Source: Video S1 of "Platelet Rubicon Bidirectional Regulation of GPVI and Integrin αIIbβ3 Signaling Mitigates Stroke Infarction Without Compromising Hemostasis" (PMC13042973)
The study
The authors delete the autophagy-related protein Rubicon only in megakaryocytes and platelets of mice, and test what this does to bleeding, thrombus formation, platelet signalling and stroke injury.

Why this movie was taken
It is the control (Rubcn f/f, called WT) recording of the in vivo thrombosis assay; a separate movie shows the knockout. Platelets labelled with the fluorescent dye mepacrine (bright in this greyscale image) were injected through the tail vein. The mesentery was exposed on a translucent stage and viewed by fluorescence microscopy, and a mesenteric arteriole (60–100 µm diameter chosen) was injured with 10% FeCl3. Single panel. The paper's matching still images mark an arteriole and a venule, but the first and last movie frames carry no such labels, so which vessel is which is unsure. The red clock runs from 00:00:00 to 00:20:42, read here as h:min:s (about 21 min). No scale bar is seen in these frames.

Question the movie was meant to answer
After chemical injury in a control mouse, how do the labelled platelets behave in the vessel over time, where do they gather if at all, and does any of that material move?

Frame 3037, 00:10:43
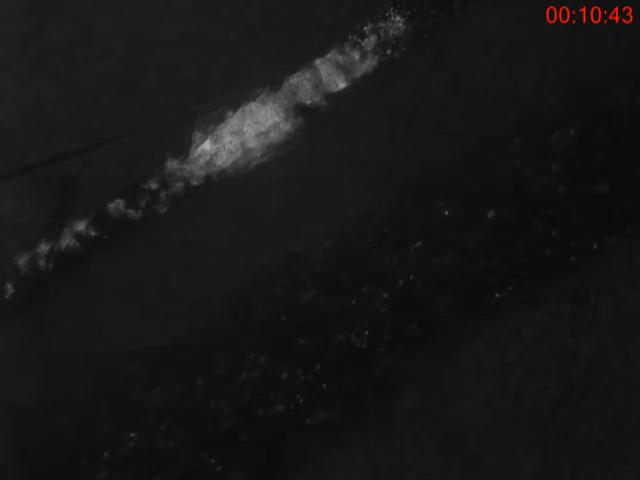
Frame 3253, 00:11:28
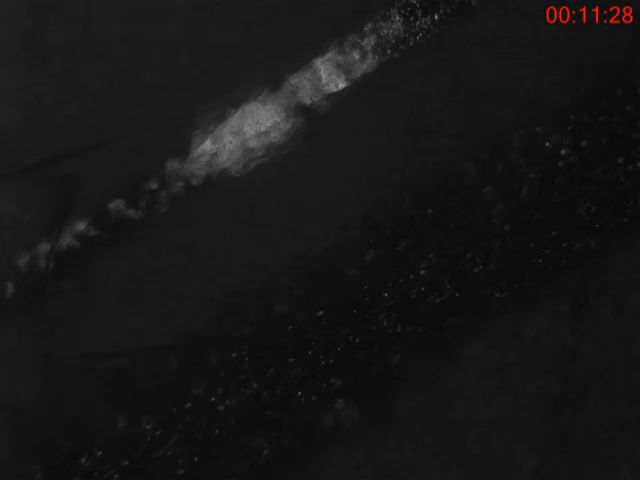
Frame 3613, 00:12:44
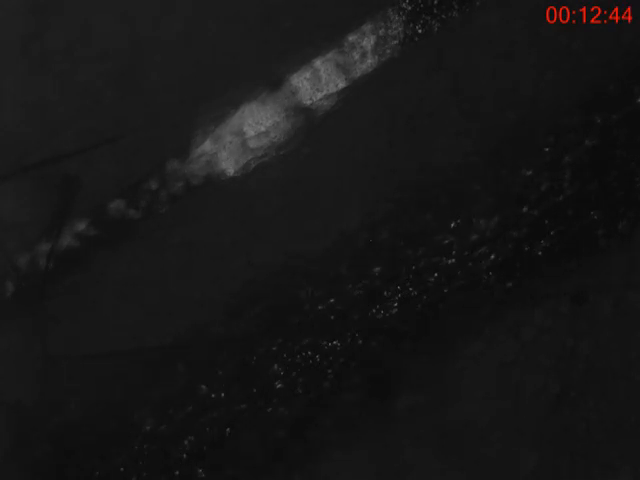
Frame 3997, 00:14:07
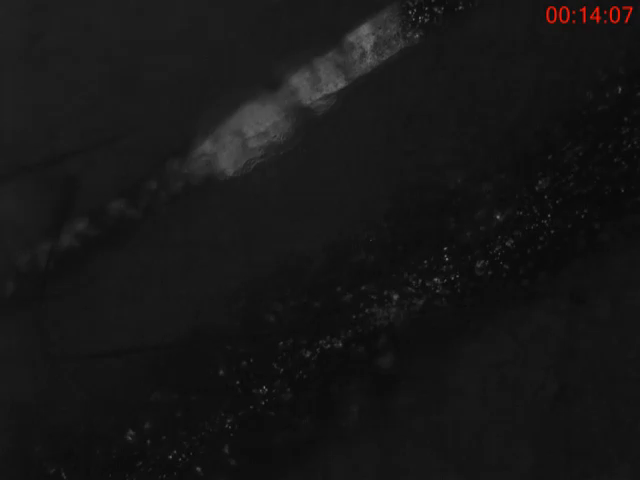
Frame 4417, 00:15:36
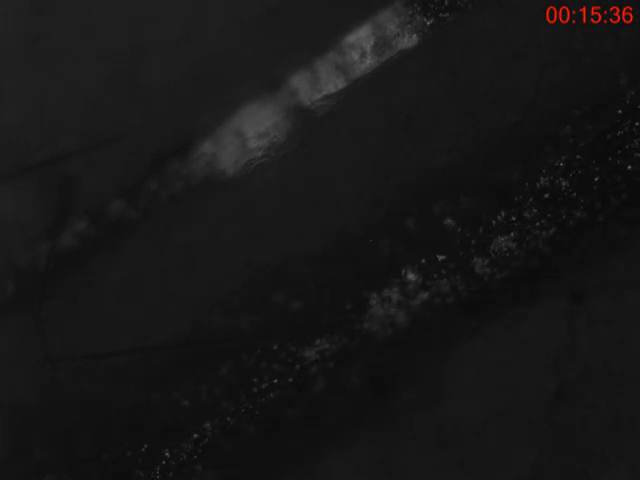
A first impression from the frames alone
Slow creep toward a seemingly plugged vessel suggests the plug is leaking plasma. Seen: from about 10:50 platelets crowd as dots at the face, and the interface stays sharp for minutes despite close contact. Notes from frame-by-frame comparison record net drift toward the face. Established: sustained net movement of blood toward a complete, rigid seal is not possible; it needs an outlet. Inference: plasma may filter through a porous platelet plug and concentrate platelets upstream, so they are packed in by seepage rather than fast capture. A side branch, a thin channel or plug retraction could also draw them in. The sharp interface suggests most contacting platelets are not immediately activated, so soluble agonists may reach only a short distance outward.

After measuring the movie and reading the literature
Platelets keep drifting toward a blocked vessel's plug
In one control mouse vessel that appears blocked by a clot, the platelets lying just in front of the clot keep moving slowly toward it for more than six minutes, but the movie cannot show where the fluid carrying them goes.

First, what could not be tested. No tracer, side-branch view, depth information or measured flow direction exists here, so the claim that plasma leaks through the plug is untested. It is also one vessel in one mouse.

A platelet plug fills the narrower vessel, presumed to be the injured arteriole. At about 10:56 the blood against its exposed face becomes a crowd of separate bright platelets: dots rise from a few to about 10-12 per frame and then stay level. Halted platelets show up better than moving ones, so this may be mainly flow slowing rather than concentration.

The drift holds for 14:07-20:42. Best displacement points toward the plug in 144 of 184 frame pairs, is zero in 13 and away in 27; most single pairs in the first two windows are no better than shuffled ones, so the case rests on the pooled counts and averages. Measured from the moving face, the averaged displacement is toward it in 24 of 24 bins, with intervals excluding zero in 22. Tissue drift is negligible. For 11:00-13:50 drift is not confirmed: 50 toward, 36 away of 88 pairs. The reader's sharp interface holds for about three minutes, then the face advances about 20 px.

Two parts of my first account are narrowed. Slowing toward the face is clear in two of six windows. Slowing with time is not steady once the advance of the face is allowed for, although the last window is slowest.

Where does the incoming blood go? Plug texture moves at most 0.032 px/s, too slowly to pull it in. No labelled cell is seen moving beyond the plug, which fits a filter. Against a simple filter, whole blood at about 2.9 px/s and an assumed 45% red-cell volume would add over 100 px of cells in 105 s, while the face advanced about 8-10 px and dots did not increase. I therefore lean, at about 45%, to a stalled pocket with weak inflow and an unresolved return or side exit. The evidence against that is real: I looked for a reverse stream and found no separate one, and no branch is in view. Seepage through the plug (about 25%) or damaged wall remains open.

The one knockout movie opened never forms a stalled end, so it cannot repeat or refute this. The paper defines occlusion as more than one minute without flow and, in the text passages, Figure 2 and supplement text read, does not mention the drift. The nearest opened paper follows shrinkage of occlusive thrombi in vitro (PMC7596481). What remains new is a tracked in vivo example, plausibly an ordinary result of incomplete sealing or branching. Interest is modest.

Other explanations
1. Plasma filtering through the platelet plug (first reader), about 25%. For: one-way drift, labelled cells held back, weakest drift at the end as a clogging filter would give, no reverse stream found. Against: the inferred cell balance fails by about tenfold; no rise in dot number; vessel darkness, a poor guide to red-cell packing, did not deepen. Neither shown nor excluded.
2. Plasma loss through the FeCl3-damaged wall, about 12%. For: the wall is injured (established knowledge). Against: cells would still pile up; no signal outside the vessel seen. Untested.
3. Thin open channel past the plug, about 10%. For: faster motion on the upper-wall side (5 to 7.5 px against 0.5 to 1.5 px, 15:53-17:39). Against: no moving signal along or beyond the plug; an oblique face explains the side difference too.
4. Plug retraction drawing blood in, about 3%: at most 0.032 px/s, mostly one to two orders too slow.
5. Tissue drift, focus or processing artefact, about 5%: tissue shift about 0 and controls pass, but late blur weakens late counts and speeds.

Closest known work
Nearest opened: PMC7596481 (passages by keyword), occlusive platelet thrombi in stenotic microfluidic channels, shrinking 4-8 µm/min, with shrinkage said to lower permeability. Same: an occlusive platelet plug after flow loss. Differs: in vitro, and no tracking of blood in front of the plug.
PMC8795216 (opened by keyword): flow beyond occluded human arteries attributed to thrombus permeability or collaterals. Same: competing routes of residual flow. Differs: CT, large arteries, distal side.
PMC6863762 (opened by keyword): review; high-shear platelet thrombi are more porous than coagulation clots. PMC6748893 (opened by keyword): modelled flow inside clots; high-occlusivity clots left for future study.
PMC8547327: opened, no match for the words sought. PMC3788741, PMC11936424, PMC3681659: abstracts only.
What is left as new: a tracked in vivo example of platelets drifting onto the face of an apparently occlusive arteriolar plug, n = 1 vessel. Ten open-access title/abstract searches or fewer cannot show that it is unreported.

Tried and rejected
Pair counts at a fixed correlation above 0.25: withdrawn, since 47-56% of shuffled pairs also pass; replaced by a shuffled 95% level and by all-pair counts. Fading of drift with time at fixed positions: narrowed, since face-relative speeds are not monotonic. Whole-window correlation: biased to slow dots. First face-following run: failed part-way, replaced by a check. Drift before 13:50: tested, not confirmed. Search for a reverse stream: no separate one found. Rising concentration: not shown. Plug retraction as driver: rejected by size. Knockout as negative control: not valid, no stalled end forms.

